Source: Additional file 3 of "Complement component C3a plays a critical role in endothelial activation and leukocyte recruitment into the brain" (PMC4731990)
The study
The authors inject bacterial lipopolysaccharide (LPS) into a brain ventricle of mice to mimic local brain infection, and test whether components of the complement system affect how blood leukocytes interact with the walls of brain vessels. They compare wild-type mice with mice lacking individual complement components or receptors.

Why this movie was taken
It shows a C6-deficient (C6−/−, C57BL/6J background) mouse about 4 h after LPS injection. C6 is needed to build the membrane attack complex. A window was drilled in the right parietal bone and the dura stripped to expose the pial vessels of the living, anaesthetised mouse. Intravenous rhodamine 6G labels leukocytes, which appear bright in this single-panel greyscale fluorescence view. Postcapillary venules 30 to 70 µm wide were chosen for observation. The authors score a cell as rolling if it moves slower than erythrocytes, and adherent if stationary for at least 30 s. Frame interval and scale are not given; no clock or scale bar is visible in the frames supplied.

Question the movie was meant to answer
Without C6, how do leukocytes behave in brain venules after LPS?

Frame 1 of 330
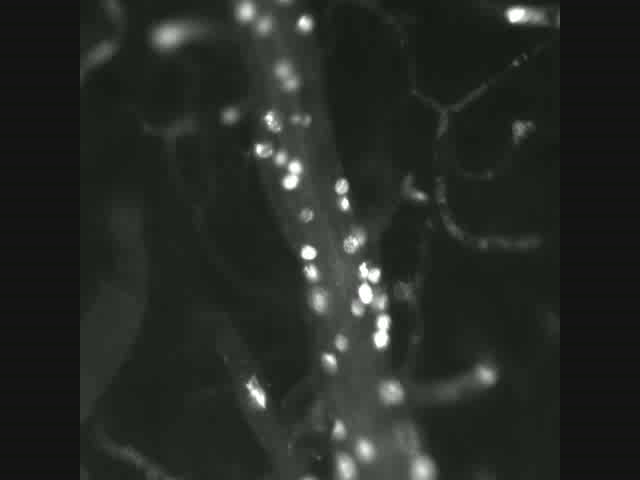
This is a pial postcapillary venule, the segment where blood leukocytes normally leave the central stream and engage the vessel wall. In a healthy brain the endothelium displays few adhesion molecules, and most leukocytes sweep past. From other work, LPS signalling makes endothelium display selectins, which catch and roll leukocytes, and ICAM-1 and VCAM-1, which hold them once chemoattractants activate their integrins. Complement can feed this process through the anaphylatoxins C3a and C5a, or through the membrane attack complex. Losing C6 prevents assembly of that complex but should leave C3a and C5a generation possible, so this mouse tests whether the terminal pore is needed for recruitment.

About 4 h after LPS, the venule already carries dozens of rhodamine-labelled leukocytes, many lined up along both walls, some in pairs and one dense cluster near a joining side branch. Mitochondria-free erythrocytes take up little dye, so the lumen stays dim. At this stage many of the cells are probably neutrophils, though the dye does not identify the type. Recruitment to the vessel therefore seems well under way without C6. One frame cannot separate rolling from firm adhesion, nor show whether numbers differ from wild type; the cells that hold their place will tell.

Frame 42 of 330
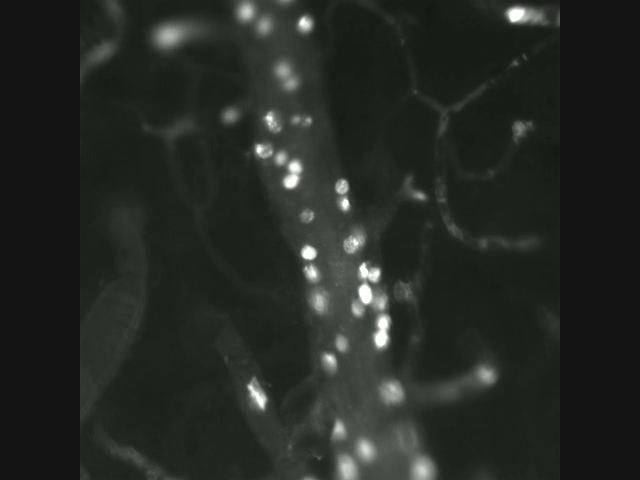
The leukocytes are holding onto the endothelium while blood moves past them. Nearly every labelled cell on both walls, including the pairs and the cluster by the side branch, keeps its place and its neighbours to within about a tenth of a cell diameter. Thin streaks along the vessel axis flash up in single images between frames 13 and 30 and are gone in the next. They fit small labelled particles, probably platelets, crossing during one exposure, so the cells are not simply sitting in stalled blood. This favours integrin-mediated arrest, probably LFA-1 or Mac-1 on ICAM-1 and VLA-4 on VCAM-1, since selectin bonds alone break and re-form quickly. Because the frame interval is unknown, the 30 s adhesion criterion is not yet met for certain.

Briefer contacts also occur: a small dim body slides around the tight leukocyte pair opposite the side branch and has left by about frame 27.

Several arrested cells look mottled, with dark patches inside a bright rim. Rhodamine 6G accumulates in mitochondria and leaves the nucleus darker, so this fits lobed neutrophil nuclei, but only weakly. Firm attachment thus appears possible without the membrane attack complex.

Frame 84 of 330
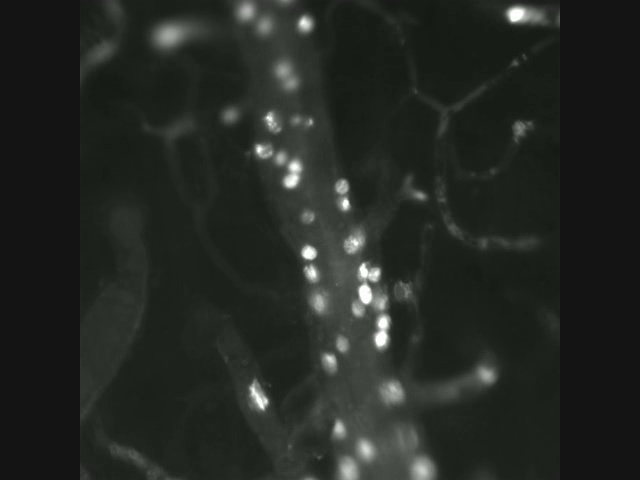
The leukocytes stay arrested in a network that is clearly perfused. Labelled streaks, probably platelets or other small particles, run along the side branch by the cluster, along a smaller vessel that joins the venule, and past the elongated cell in the narrower vessel (frames 47 to 53), then along the venule's own walls (frames 63 to 73). Each lasts one image, so it reports passage and not capture. A streak in the side branch followed by one in the venule beyond its mouth suggests that the branch feeds the venule, though a single particle cannot be followed from one to the other.

Along both walls and in the cluster, each cell keeps its place and neighbours despite this flow, which argues for sustained integrin bonds rather than a pause between selectin steps. Free-flowing leukocytes may pass too fast to be caught.

In other inflamed venules, neutrophils use Mac-1 to crawl toward an exit site. Here any shift of an adherent cell is only a small fraction of its diameter, too little to call crawling, and none crosses into the tissue. Holding on does not appear to require the membrane attack complex.

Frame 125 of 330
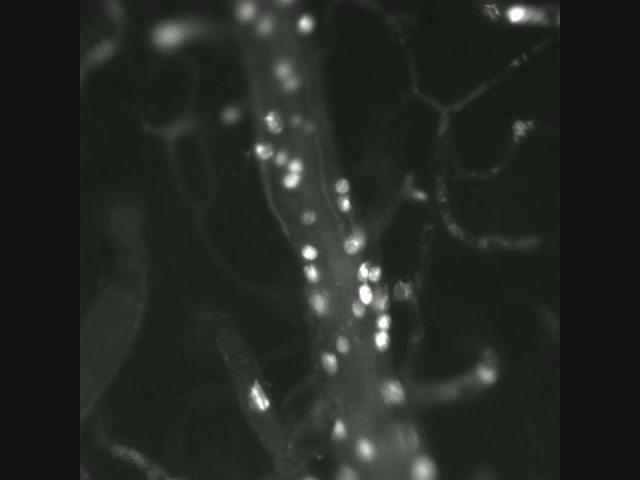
Most leukocytes keep resisting the flow, but attachment is now seen to give way in places. At the venule's wide end, a leukocyte at the edge of the view loses its place between frames 90 and 97, leaving only a dimmer body there, so it has probably slid or detached out of view. In the group near the narrower end, the outer of two small bodies slips toward the wider end by about half its own width while dimming; it remains attached. Its neighbours stay put, so this is not drift of the tissue. Weaker or ageing bonds that yield to shear would do this, and so would slow active crawling.

Thin streaks follow both walls at frame 125, again as platelets carried past would draw.

Nearly all other leukocytes on both walls and in the side-branch cluster hold, so their bonds resist real shear, as integrin-mediated arrest should, without the membrane attack complex. A mottled cell appears beside the bright one in the distant neighbouring vessel, and a faint body arrives beside the bright cell at the far end of the lower side branch. Both arrive too abruptly to show rolling.

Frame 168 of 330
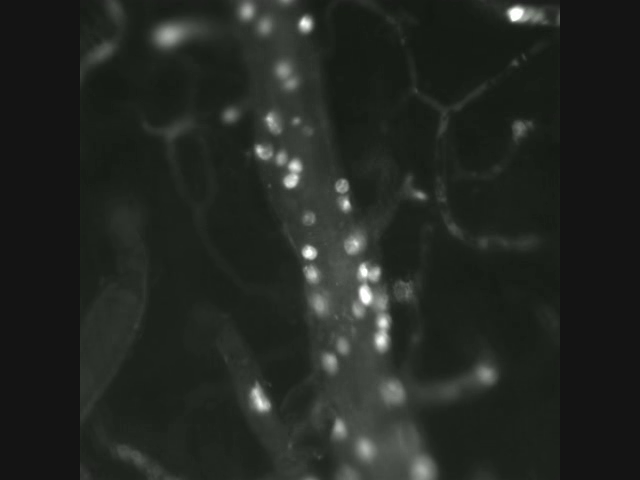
Flow past the arrested leukocytes now reveals its direction. The streak on the wall opposite the cluster at frame 125 ends about where another begins in the next image, closer to the venule's wider end, as one slow particle near the wall would do. Blood therefore runs from the narrower toward the wider end. Later streaks switch between the two sides and are nearly absent at frame 168, so they are not fixed endothelial staining.

Between the two walls, beside the side-branch cluster, a few tiny bright specks rearrange from image to image. They may be platelets touching the endothelium or adherent cells briefly, though their paths cannot be followed.

The leukocytes on both walls and in the cluster stay close to their places, so their bonds outlast these contacts without the membrane attack complex. The small body near the narrower end slips downstream by roughly another half of its width, so it yields slowly where its neighbours do not. Two visitors leave: the mottled cell beside the bright one in the distant vessel soon disappears, and the faint body at the far end of the lower side branch moves off along a connecting vessel and is gone by about frame 150.

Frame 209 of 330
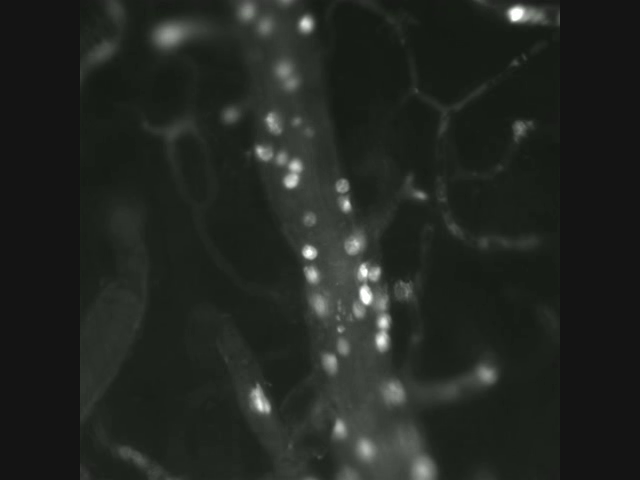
A leukocyte or small aggregate probably rolls briefly along the venule wall. A bright elongated body appears just upstream of the isolated leukocyte pair and advances toward it over three successive images (frames 180 to 187). It covers roughly two to three leukocyte diameters and then nearer two per image, whereas wall streaks span more than ten, and it is gone by frame 190. Slow, slackening movement along the wall is what transient selectin bonds would give, but the body was not captured and its identity is uncertain.

Small particles, probably platelets, also linger at the wall or on cells already stuck there. The specks between the two walls, next to the side-branch cluster, rearrange at first, then become brighter and more numerous, ending as a short string along the vessel axis. That alignment fits shear drawing out a loose aggregate or tether. Activated endothelium can hold platelets through P-selectin or von Willebrand factor, and adherent neutrophils can also bind them, but leukocyte fragments would look similar.

The arrested leukocytes neither crawl nor detach detectably in this interval, so adhesion persists without C6.

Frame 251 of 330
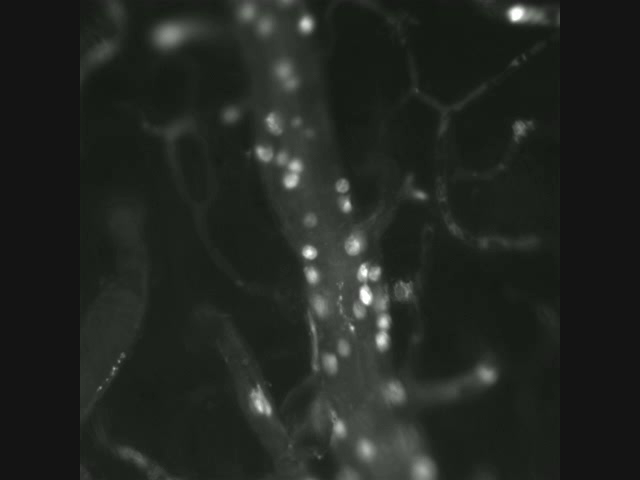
Small particles, probably platelets, are now joining into a persistent chain on the venule wall. The loose specks beside the side-branch cluster close up into a nearly continuous beaded thread along the vessel axis, its far end bending toward the cluster. The chain stays in the same stretch of vessel, so something must tether it against flow. Activated endothelium releases von Willebrand factor that assembles into strings and recruits platelets; C5a, which C6 loss should spare, is one trigger of that release besides the membrane attack complex [PMC11584422]. Leukocyte membrane threads or fragments would look similar. A second row grows on the wall of a large neighbouring vessel, from one spot near frame 240 to a line of beads by frame 247. That vessel carries no obvious adherent leukocytes, so the row there need not be built on them.

Along the wall opposite the cluster, streaks in three successive images (frames 245 to 251) lie almost end to end, each about 12 to 16 leukocyte diameters long. They trace one particle moving toward the wider end.

Against that flow the arrested leukocytes neither roll nor detach visibly. Their adhesion continues without C6, though this says nothing about wild-type numbers.

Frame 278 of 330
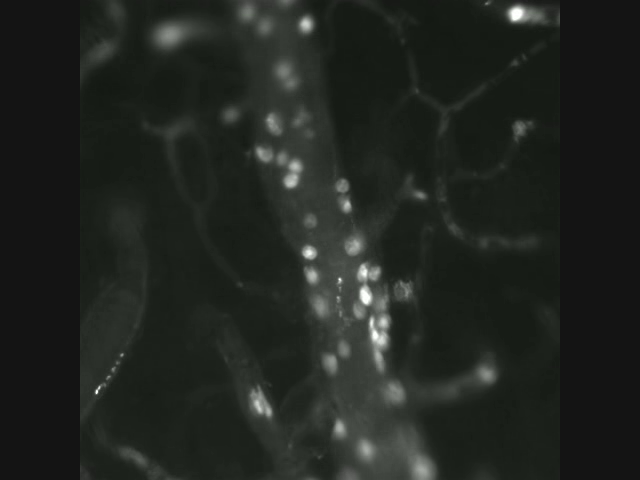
Leukocyte-sized bodies now move slowly along the venule wall while the established leukocytes stay arrested, so rolling-type contacts probably form without C6. A faint body, about the size of a leukocyte, appears near the narrower end at about frame 270 and advances by only about half to one leukocyte diameter per image, far slower than the wall streaks. A second, much brighter body comes down beside the cluster as a long streak at frames 275 to 277; its trace is shorter at frame 278, as it would be if the body were slowing on the wall. Either could be a leukocyte or a small aggregate. Earlier, near frames 253 to 260, another bright body passes out of the wide end.

The chain on the wall catches and loses material. A compact, intensely labelled body, smaller than the leukocytes, sits at the chain's end nearest the cluster in two successive images, with a tail trailing downstream in the second, and is then gone. The chain's bright bend fades with it, so a small aggregate probably broke away; a leukocyte fragment remains possible. The row on the large neighbouring vessel persists.

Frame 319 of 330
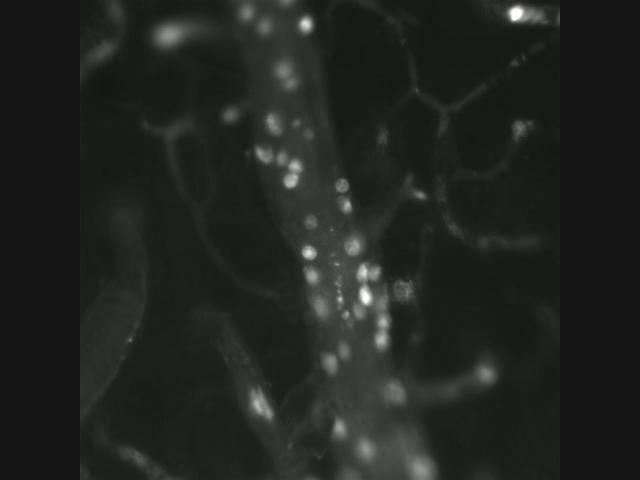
A leukocyte or small aggregate rolls or slides along the venule wall past the arrested cells. The bright body from beside the cluster advances in every image to about frame 300, passing the mouth of the lower side branch and leaving the view at the wide end. It covers about two leukocyte diameters per image, roughly a sixth of the distance drawn by slow particles at the wall. It is therefore slower than even these near-wall particles, as rolling requires. The fainter body near the narrower end speeds up and is lost by about frame 297, as if its bonds had let go. Selectin-type contacts thus probably operate without C6.

The chain beside the cluster loosens into separate specks along the vessel axis. Most of the row on the large neighbouring vessel disappears abruptly between frames 293 and 297, as if a shared tether failed.

Most established leukocytes remain close to their starting sites, but several have crept downstream since the start, by about a third to two-thirds of a cell diameter, while close neighbours stayed put. Active crawling or slow slippage could do this. None is seen leaving the vessel, so firm arrest persists without the membrane attack complex.

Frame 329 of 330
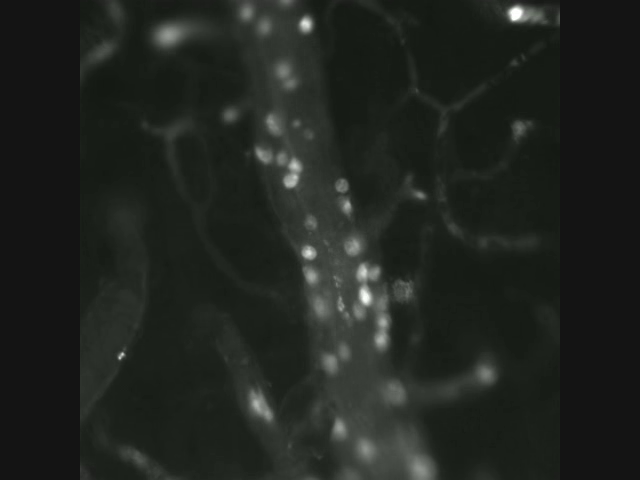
The small tethered particles on the vessel walls, probably platelets, keep exchanging while the leukocytes stay arrested. The chain beside the side-branch cluster first re-forms as an evenly beaded row. Its end then draws out into a faint tail downstream, toward the venule's wider end, and finally it shortens to a compact, broken segment as the tail disappears. Shear stretching a loose tether, followed by loss of material or recoil, would produce this sequence. Leukocyte fragments remain possible.

In the large neighbouring vessel, a compact bright body appears at the edge where the row had almost vanished and stays to the end, so that wall can still capture material.

Nearly all the established leukocytes hold their positions through these last images, with no new detachment or exit, and any creep here is too small to see. Thus C6, and therefore the membrane attack complex, appears dispensable for sustained arrest in this venule. Whether its loss reduces the number of rolling or adherent cells needs the wild-type comparison.

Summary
LPS-activated endothelium captures leukocytes through selectins and, from other work, arrests them through integrins binding ICAM-1 and VCAM-1. At frame 1, dozens of leukocytes already line this C6-deficient venule, and most remain near their sites to frame 329. Streaks, probably platelets carried past, appear from about frame 13, and streaks lying end to end in successive images (frames 125 to 130 and 245 to 253) show blood running toward the wider end.

Attachment is not absolute. One leukocyte at the wide end loses its place between frames 90 and 97. Several others creep downstream by about a third to two-thirds of a cell diameter over the movie, and one small body near the narrower end by more than its own width, while close neighbours stay put. Three bodies move slowly along the wall: one at frames 180 to 187, a faint one at about 270 to 293, and a bright one at about 277 to 300. From frame 209, small particles, probably platelets, form a string beside the side-branch cluster, which is a chain by frame 251 and then loses and regains material. A row on the large neighbouring vessel forms from frame 240 and mostly vanishes between 293 and 297. No leukocyte is seen crossing into the tissue. The 330 frames hold about 100 distinct images, and their real interval is unknown.

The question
The movie answers partly. Without C6, many leukocytes adhere after LPS and most stay (compare frames 1, 84, 209 and 329), under flow. The membrane attack complex is therefore not strictly required for arrest here. Rolling is infrequent but probably present: the bright body at frames 277 to 300 advances about two leukocyte diameters per image, roughly a sixth of the distance drawn by slow wall particles. Faster rollers could be missed, and the 30 s criterion cannot be checked. In the companion movies, a wild-type mouse also shows dozens of adherent cells and a C3-deficient mouse only a few. This suggests that C6 loss resembles wild type more than C3 loss does, so complement steps before the membrane attack complex may matter more. One recording each, of vessels that differ in size and branching, cannot show whether C6 loss changes the numbers.

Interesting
1. A few cells creep, including some in the row on the wall opposite the cluster and the elongated cell in the narrower vessel. All shift toward the wider end or the same way, with the flow. I am confident of the movement, which far exceeds tissue drift, but not of its cause: integrin-dependent crawling or passive slippage. Track cells at a known interval, then block Mac-1 or LFA-1.

2. Beaded chains form, lose material and re-form on two vessels. One vessel has no obvious adherent leukocytes, and similar rows of specks appear late in the C3-deficient movie. This makes platelets on von Willebrand factor somewhat likelier than leukocyte threads and argues against an effect special to C6 loss. Late onset could also mean that prolonged illumination of the dye activates the endothelium. Label CD41, von Willebrand factor and Ly6G, block GPIbα, and vary the light dose.

3. A granular body just outside the venule wall, beside the cluster, stays in place from frame 1 to 329. It could be a perivascular macrophage, an emigrated leukocyte or a cell in a capillary. A similar body lies beside the C3-deficient venule, where few leukocytes adhere, which makes a resident cell a little likelier. Confidence is low. Depth-resolved imaging with CD206, Ly6G and endothelial labels would distinguish these.

